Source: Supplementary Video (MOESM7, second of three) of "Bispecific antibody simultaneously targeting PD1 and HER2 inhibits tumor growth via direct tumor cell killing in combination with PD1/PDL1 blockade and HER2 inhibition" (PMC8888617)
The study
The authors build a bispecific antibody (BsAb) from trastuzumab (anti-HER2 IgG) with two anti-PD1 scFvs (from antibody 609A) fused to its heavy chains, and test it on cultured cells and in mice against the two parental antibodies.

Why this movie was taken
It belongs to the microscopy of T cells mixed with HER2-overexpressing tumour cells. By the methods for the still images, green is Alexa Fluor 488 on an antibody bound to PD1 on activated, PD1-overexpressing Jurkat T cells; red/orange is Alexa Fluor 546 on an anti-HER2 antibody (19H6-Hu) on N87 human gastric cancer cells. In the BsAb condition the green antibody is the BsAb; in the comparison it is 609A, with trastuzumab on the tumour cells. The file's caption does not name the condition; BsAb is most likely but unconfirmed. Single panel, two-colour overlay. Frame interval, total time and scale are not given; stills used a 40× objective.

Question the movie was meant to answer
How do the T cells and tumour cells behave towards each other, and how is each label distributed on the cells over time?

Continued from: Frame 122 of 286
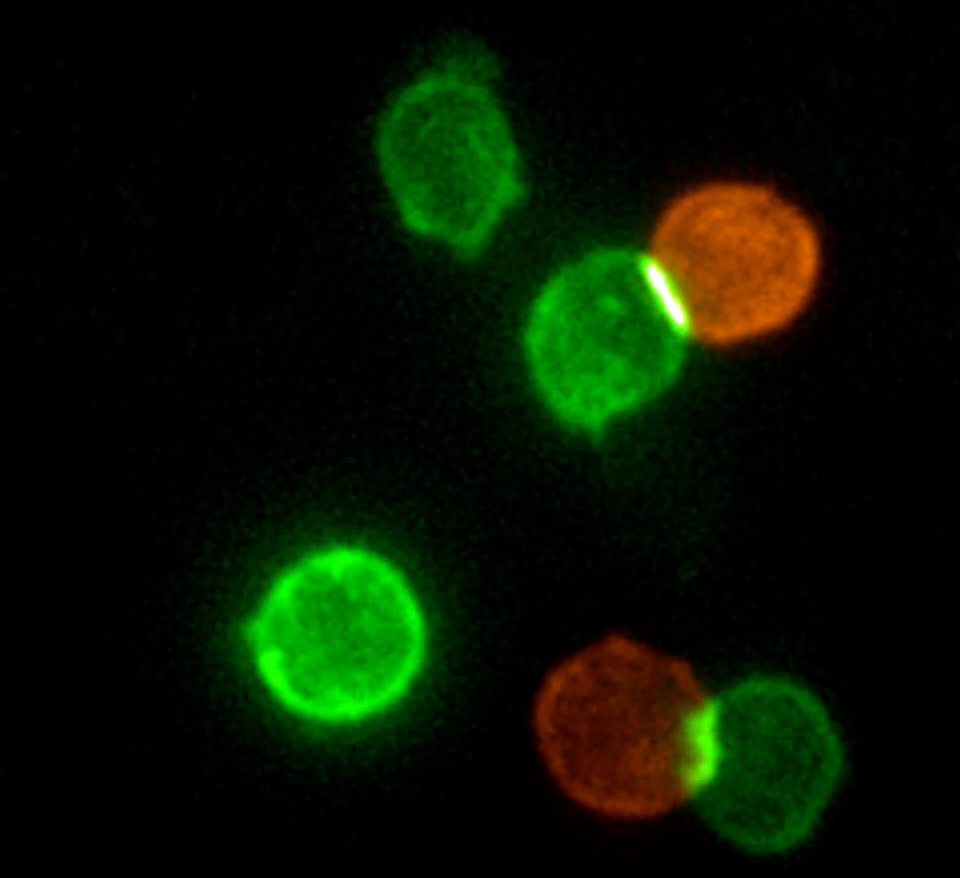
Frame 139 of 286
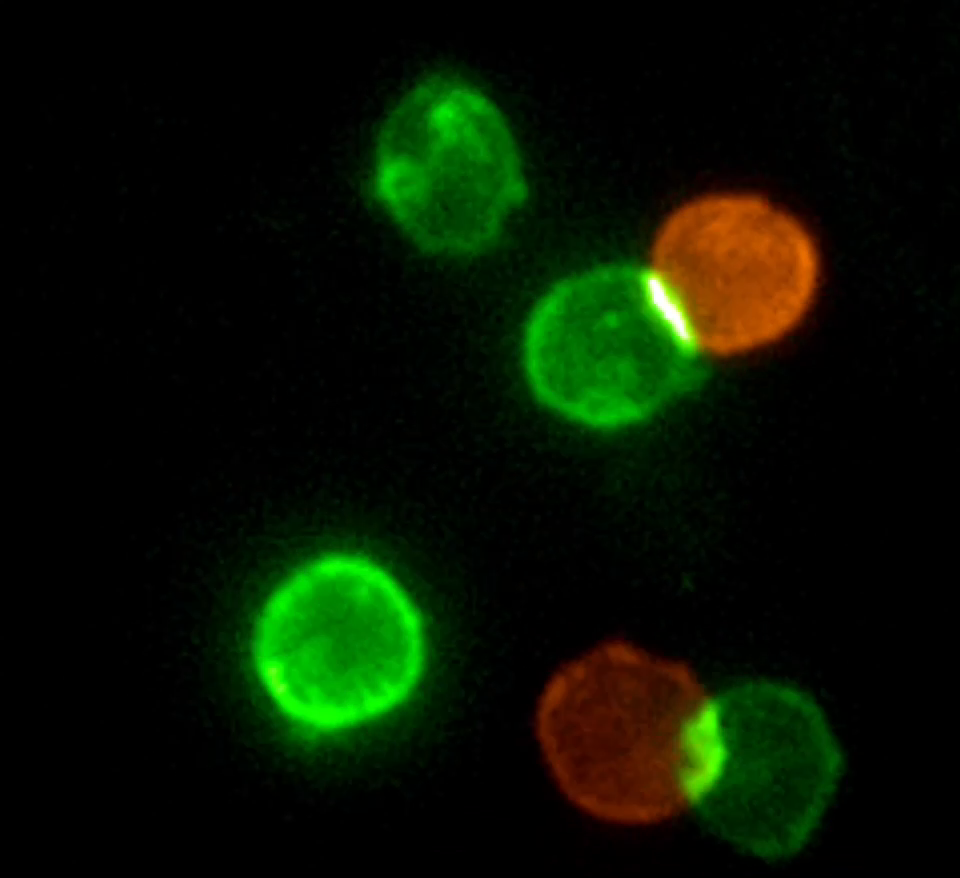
The unattached T cell shows the fastest remodelling. It drew out a pointed protrusion and angular base, then withdrew the point and became oval, with two PD1-bright patches near the earlier point and along one flank. Withdrawn membrane has probably crumpled into folds there, since no tumour cell touches either patch.

The upper T cell has retracted its pointed far-side protrusion and put out a faint lobe beside one end of the junction. Losing the point weakens the idea of lasting polarisation. The lobe could begin to widen the contact, but the saturated PD1 band is barely longer. The small spot inside this cell has survived at least two new acquisitions in the same place, so a passing ruffle is now less likely than an internalised cluster or stable fold.

The lower junction has broadened into a crescent with a dimmer middle as its T cell turns angular. A tilted contact disc probably explains this, though receptors could be gathering toward its edges. The free T cell has smoothed again and shows no cap.

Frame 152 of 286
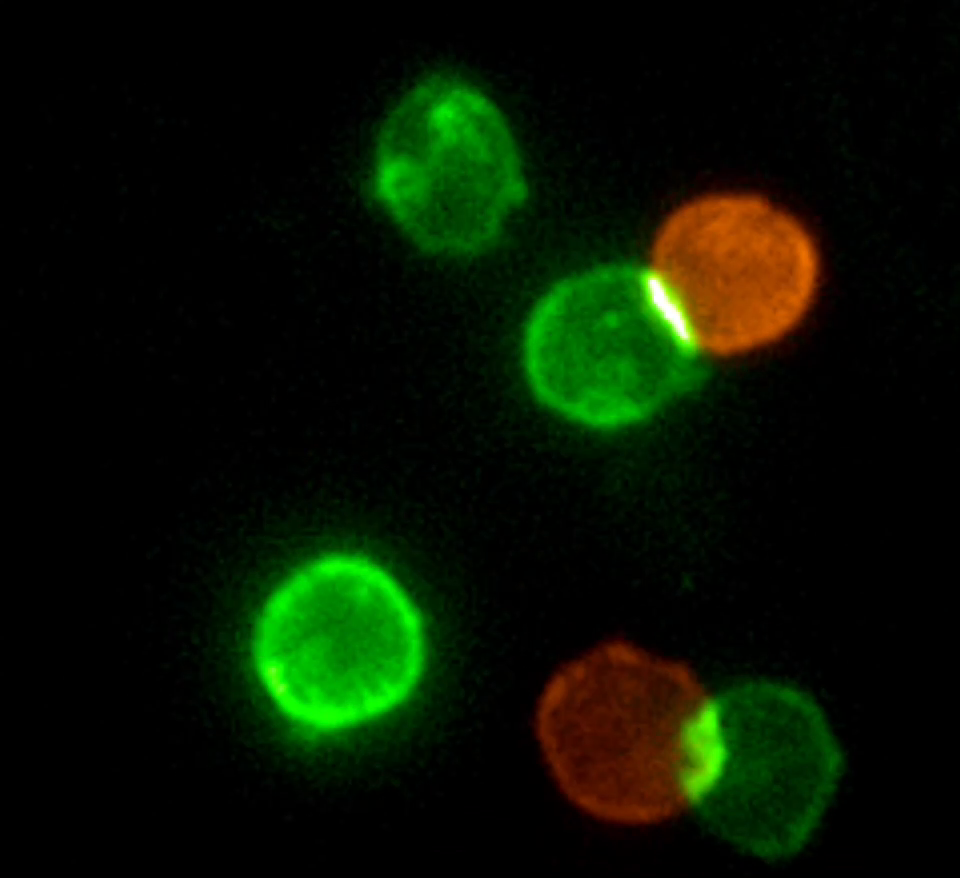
Neither the T cells nor the tumour cells visibly changed over this interval. The saturated band of PD1-bound antibody, the crescent-shaped lower junction, the faint lobe beside the upper contact and the unattached T cell's two PD1-bright patches all keep the same form. These lobes and folds reshaped between earlier acquisitions, so this is most likely another held image of one time point rather than a pause in cortical activity.

The open questions therefore stay open. Whether the lobe beside the upper junction will adhere and widen the contact, and whether the lower crescent's dim middle comes from tilt or from receptors moving outward, can only be judged at the next new acquisition. The unchanged spot inside the upper T cell likewise adds nothing to the case for an internalised cluster or stable fold.

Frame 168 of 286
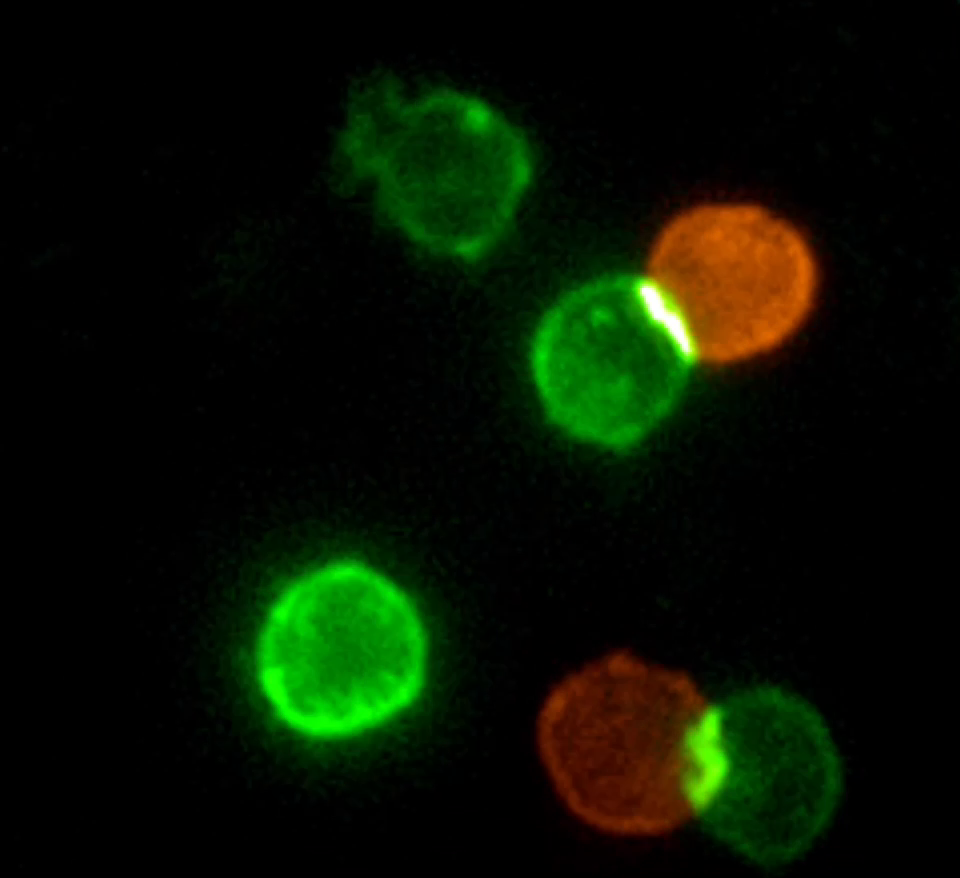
The unattached T cell probes toward the upper pair and then withdraws. It first spreads a broad, faint sheet that reaches, or overlaps out of focus, the edge of the upper T cell. By the next new acquisition the sheet is gone, the body is round and a ragged ruffle stands on the opposite side. No PD1-bound antibody gathers where the sheet met the other T cell, as expected if capture needs HER2 opposite, though true membrane contact is uncertain. Of its two PD1-bright patches, the one on the flank has dispersed, which fits a transient fold. The other has shrunk to a compact spot near the cell edge that is present in both acquisitions, so a lasting bright spot can occur in a T cell without tumour contact.

The upper T cell has withdrawn the lobe beside its junction, so that lobe did not visibly adhere and widen the contact. Its saturated band remains, slightly longer and now kinked, perhaps following uneven membranes. The internal spot persists through both new acquisitions, keeping an internalised cluster or stable fold plausible.

The lower T cell has rounded again, and its crescent is now a wavier strip with a less distinct dim middle, favouring tilt or uneven apposition over lasting outward receptor movement. The free T cell still has no cap.

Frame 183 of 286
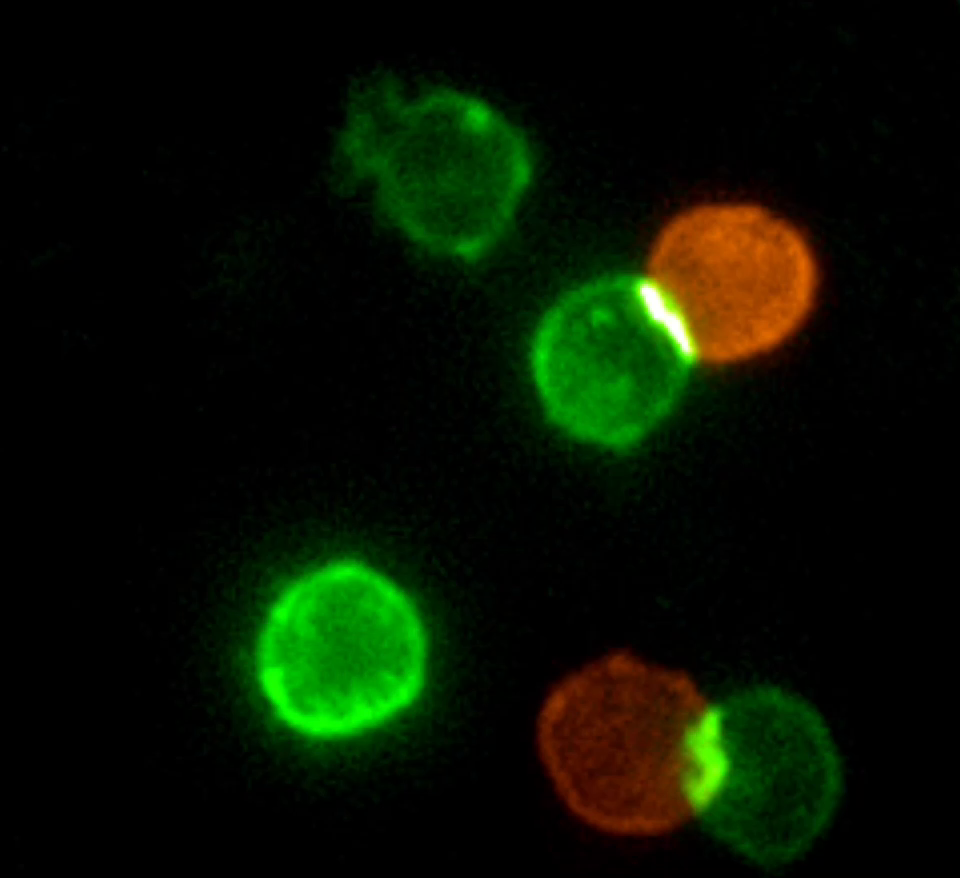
Neither the T cells nor the tumour cells visibly changed over this interval. The kinked band of PD1-bound antibody at the upper junction, the wavy lower strip and the ragged ruffle on the unattached T cell all keep the same form. That ruffle had appeared within a single acquisition step, so a living cortex would be unlikely to hold it this still, and this is most likely another held image of one time point.

The interval therefore cannot show whether the upper band's slight lengthening is real growth of the contact or only a change in membrane fit, nor whether the lower contact is settling into a more even apposition. The spot inside the upper T cell gains no further support as an internalised cluster or stable fold, and the free T cell's lack of a cap is the same observation as before, not a new one.

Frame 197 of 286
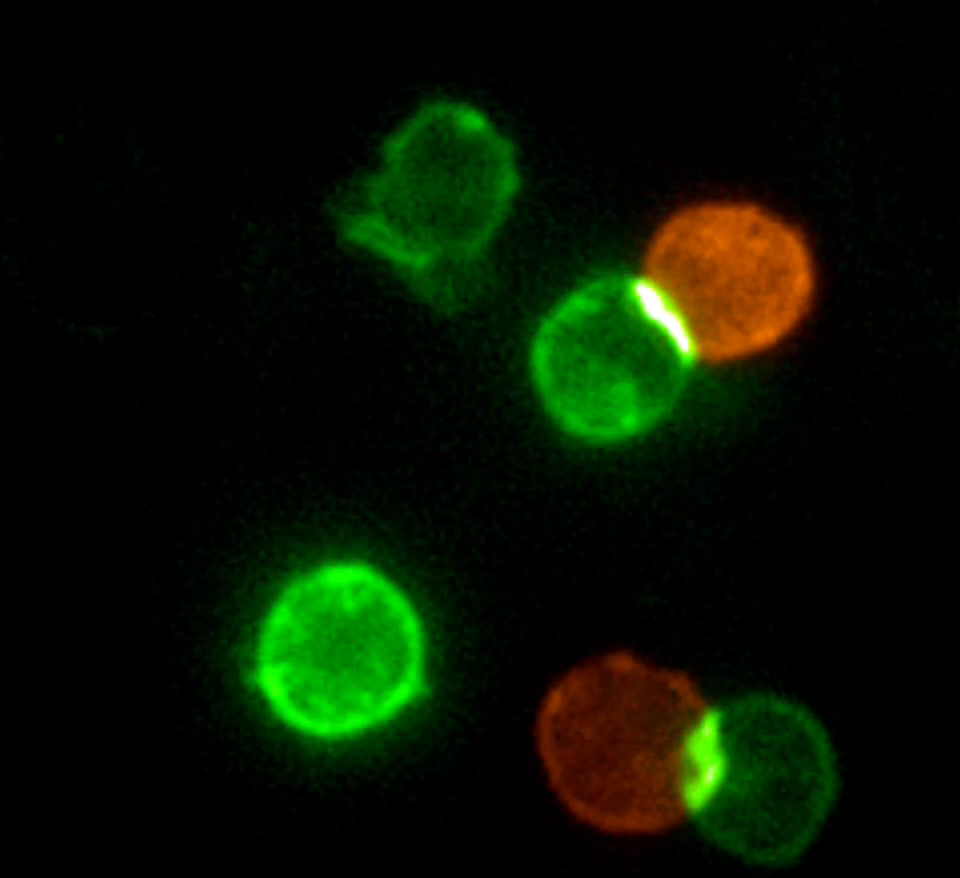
The upper T cell's tumour contact has evened out while the membrane around it keeps moving. In a single new acquisition, held for the rest of the interval, the saturated band of PD1-bound antibody loses most of its kink and looks slightly thicker without clearly lengthening. The kink was therefore probably a passing mismatch between the membranes, and bridges, if present, hold while the fit adjusts. A faint haze beside the band's lower end may be an out-of-focus lobe.

Inside that cell the long-lived spot is no longer distinct. A short streak lies nearer the rim and a new patch sits on the opposite side, so the spot may have moved or unfolded, weakening the stable-fold idea without proving internalisation.

The lower junction is more compact and now holds two small foci, one stronger, where the PD1-bound antibody reaches display saturation. They could be local PD1 clusters or places where membranes stack; their pale look does not show added HER2.

The unattached T cell has replaced its ruffle with a folded sheet and a faint lobe toward the upper pair. The free T cell raises two small points but still forms no cap.

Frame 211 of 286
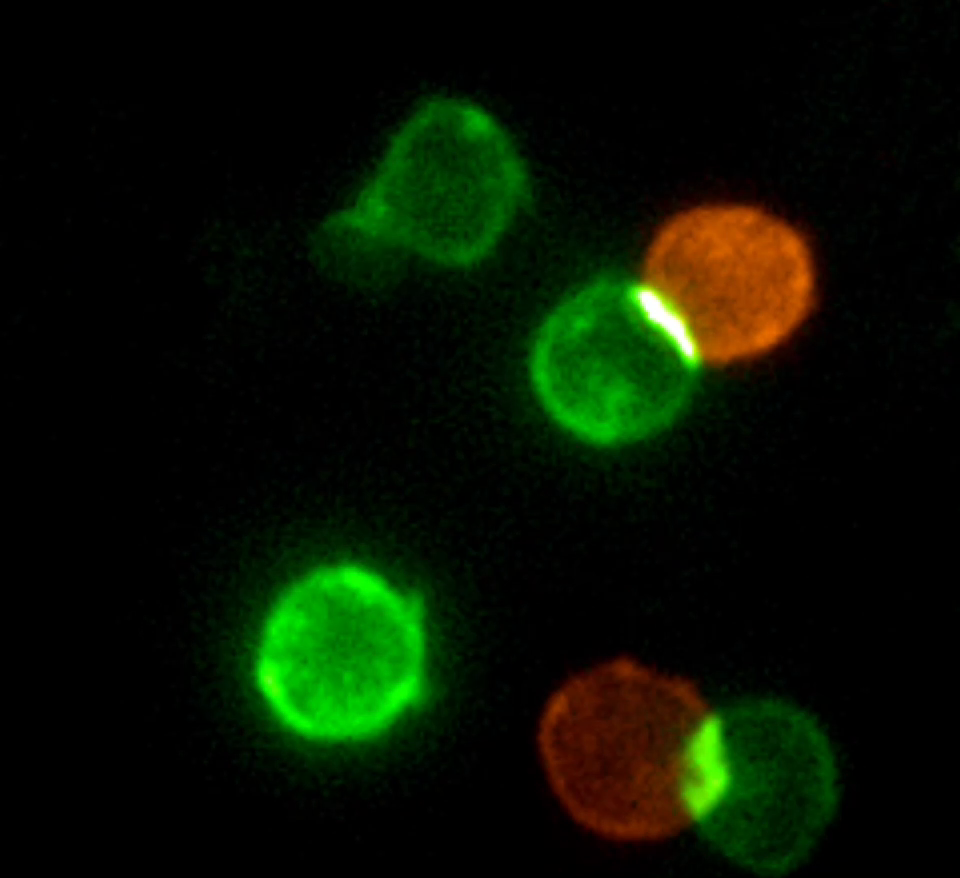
The unattached T cell gathers its loose folds into one extension while both tumour contacts hold. In a single new acquisition, held for the rest of the interval, it withdraws the lobe toward the upper pair and becomes teardrop-shaped, tapering on the far side into a faint, rounded lobe. That is probably a bleb or thin sheet partly out of focus, and again suggests undirected cortical activity.

The upper T cell keeps its saturated band of PD1-bound antibody, now nearly straight and no longer. The haze beside its lower end has gone, so if that was a lobe, it did not extend the contact. Inside the cell, a small spot is distinct again near the rim and the opposite patch has become more diffuse. Shifting folds or mobile internalised clusters could both do this.

The lower junction keeps its extent while its PD1-bright foci fade below saturation. Passing membrane stacking, a slight focus change or a cluster breaking up could each do this. The free T cell shifts its small surface points but forms no cap.

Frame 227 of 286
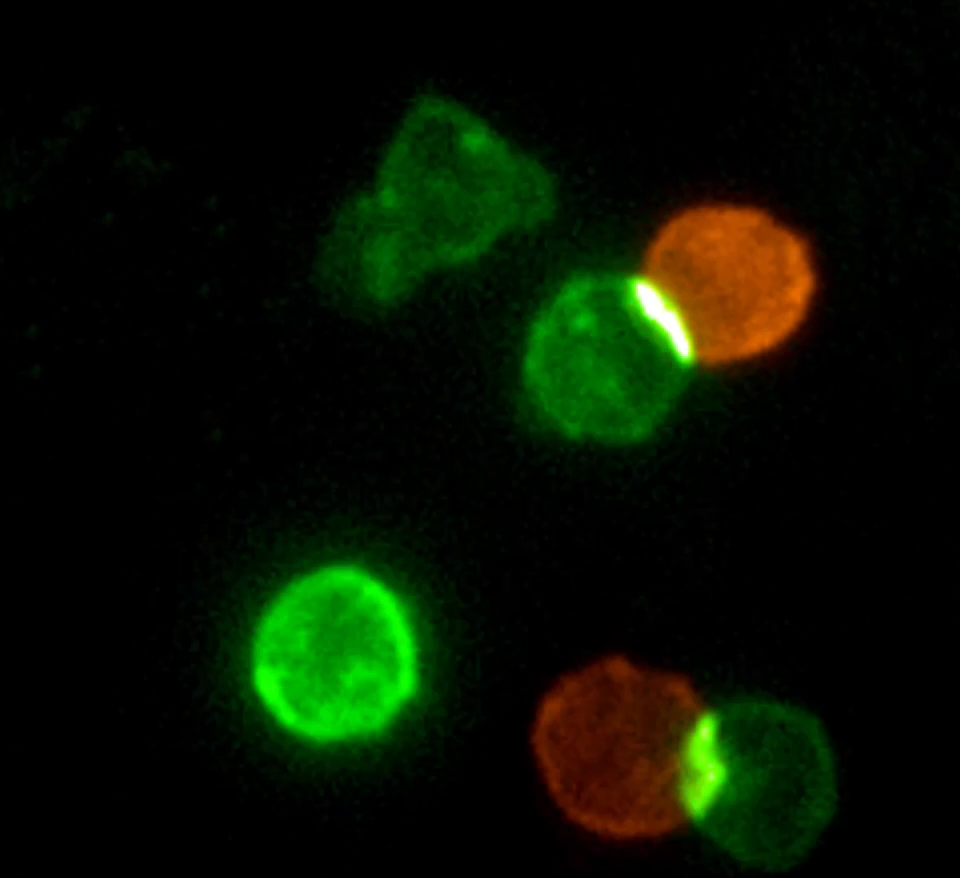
The unattached T cell now extends its membrane in several directions at once. At the first of two new acquisitions it turns from a teardrop into a star, with a thin point on the far side, a lobe toward the upper tumour cell and a broad, faint sheet. By the second it has pulled these into a triangular body with a folded lobe on the far side. Its rim is less distinct, so it may be flattening or tilting. The lobe stops short of the HER2-labelled cell and gathers no PD1-bound antibody, consistent with capture needing actual contact.

The upper T cell raises and then withdraws a small bump beside its junction, and the saturated band again fails to lengthen. Its surface away from the junction dims by about a sixth while the free T cell keeps its brightness, which bleaching alone would not do and PD1 drainage would, though a change of focus on this cell remains possible. Its internal spot stays near the rim while the opposite patch fades, so that patch was probably a passing fold; the spot remains unresolved.

The lower junction keeps its extent, and its two PD1-bright foci return in both acquisitions, which favours recurring or stable clusters over a passing overlap. The free T cell has smoothed its surface points and still has no cap.

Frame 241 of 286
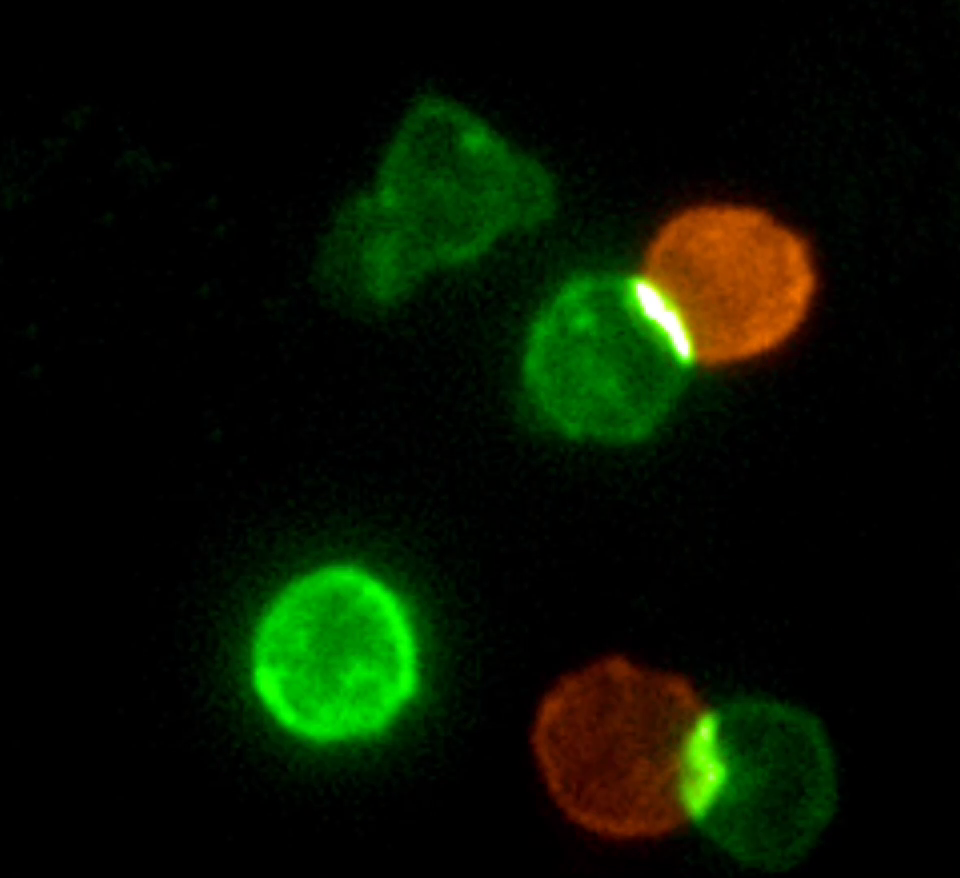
Neither the T cells nor the tumour cells visibly changed over this interval. The saturated band of PD1-bound antibody at the upper junction, the patchy lower strip, the spot near the upper T cell's rim and the unattached T cell's triangular body with its folded lobe all keep the same form. That T cell had gone from teardrop to star to triangle in two acquisition steps, so its cortex would be unlikely to hold this still, and this is most likely another held image of one time point.

The interval therefore cannot show whether the unattached T cell's lobe will go on to reach the upper tumour cell, which would be the most direct test here of whether new HER2 contact starts PD1 capture. It also adds no evidence on how durable the two existing contacts are, or on whether the internal spot is an internalised cluster or a fold.

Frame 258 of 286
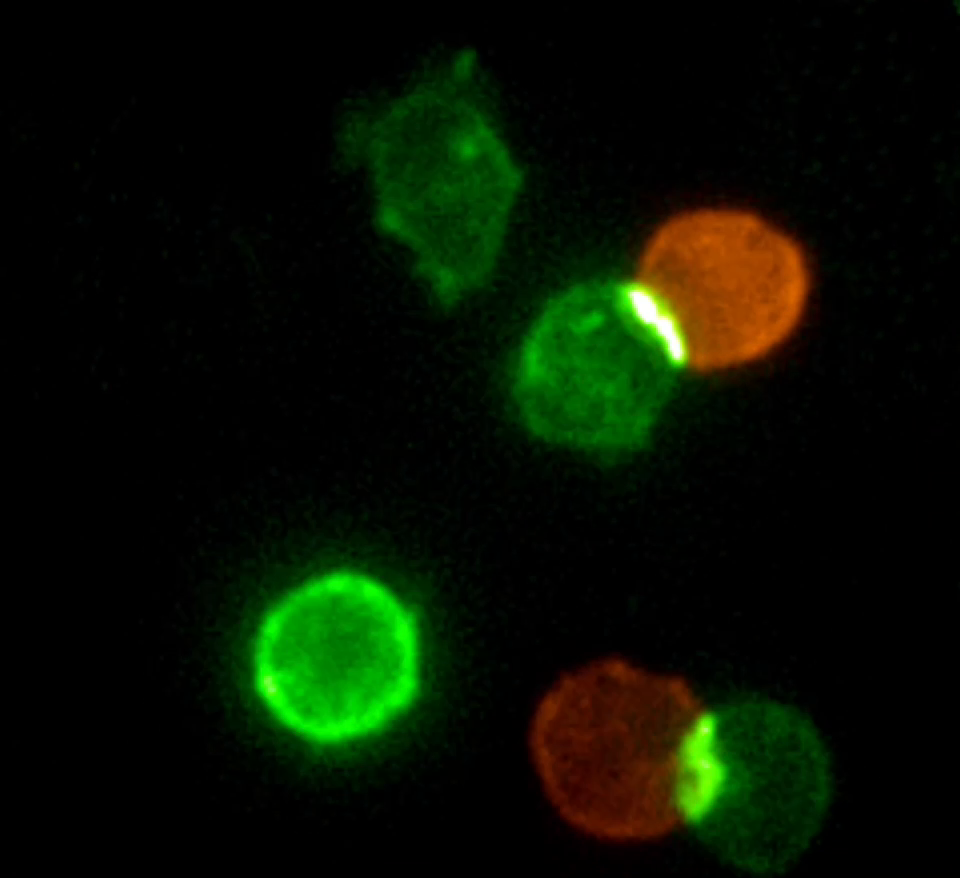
The unattached T cell reaches toward the upper tumour cell, then withdraws without visibly making contact. At the first of two new acquisitions it has lost its far-side lobe and spread a ruffled sheet toward that cell, leaving a PD1-bright knot on its opposite edge. By the second it has pulled the sheet back and become elongated, with a small point at each end and a faint sheet on the far side. The hoped-for test of new HER2 contact therefore did not happen, and the quick reversal again suggests undirected cortical probing.

The upper T cell raises a small far-side bump that gives way to a broader, blunt edge, while its saturated PD1 band keeps its length. Its internal spot now appears as a short streak, which fits a fold or an elongated internal compartment.

The lower junction keeps its extent and its PD1-bright foci, and shows a PD1-poor gap inside a brighter outline. HER2 is not raised in that gap, so it is perhaps a tilted contact disc with uneven capture. The free T cell has a smoother rim with one tiny, very bright point, probably dense PD1 label at display saturation, but no cap.

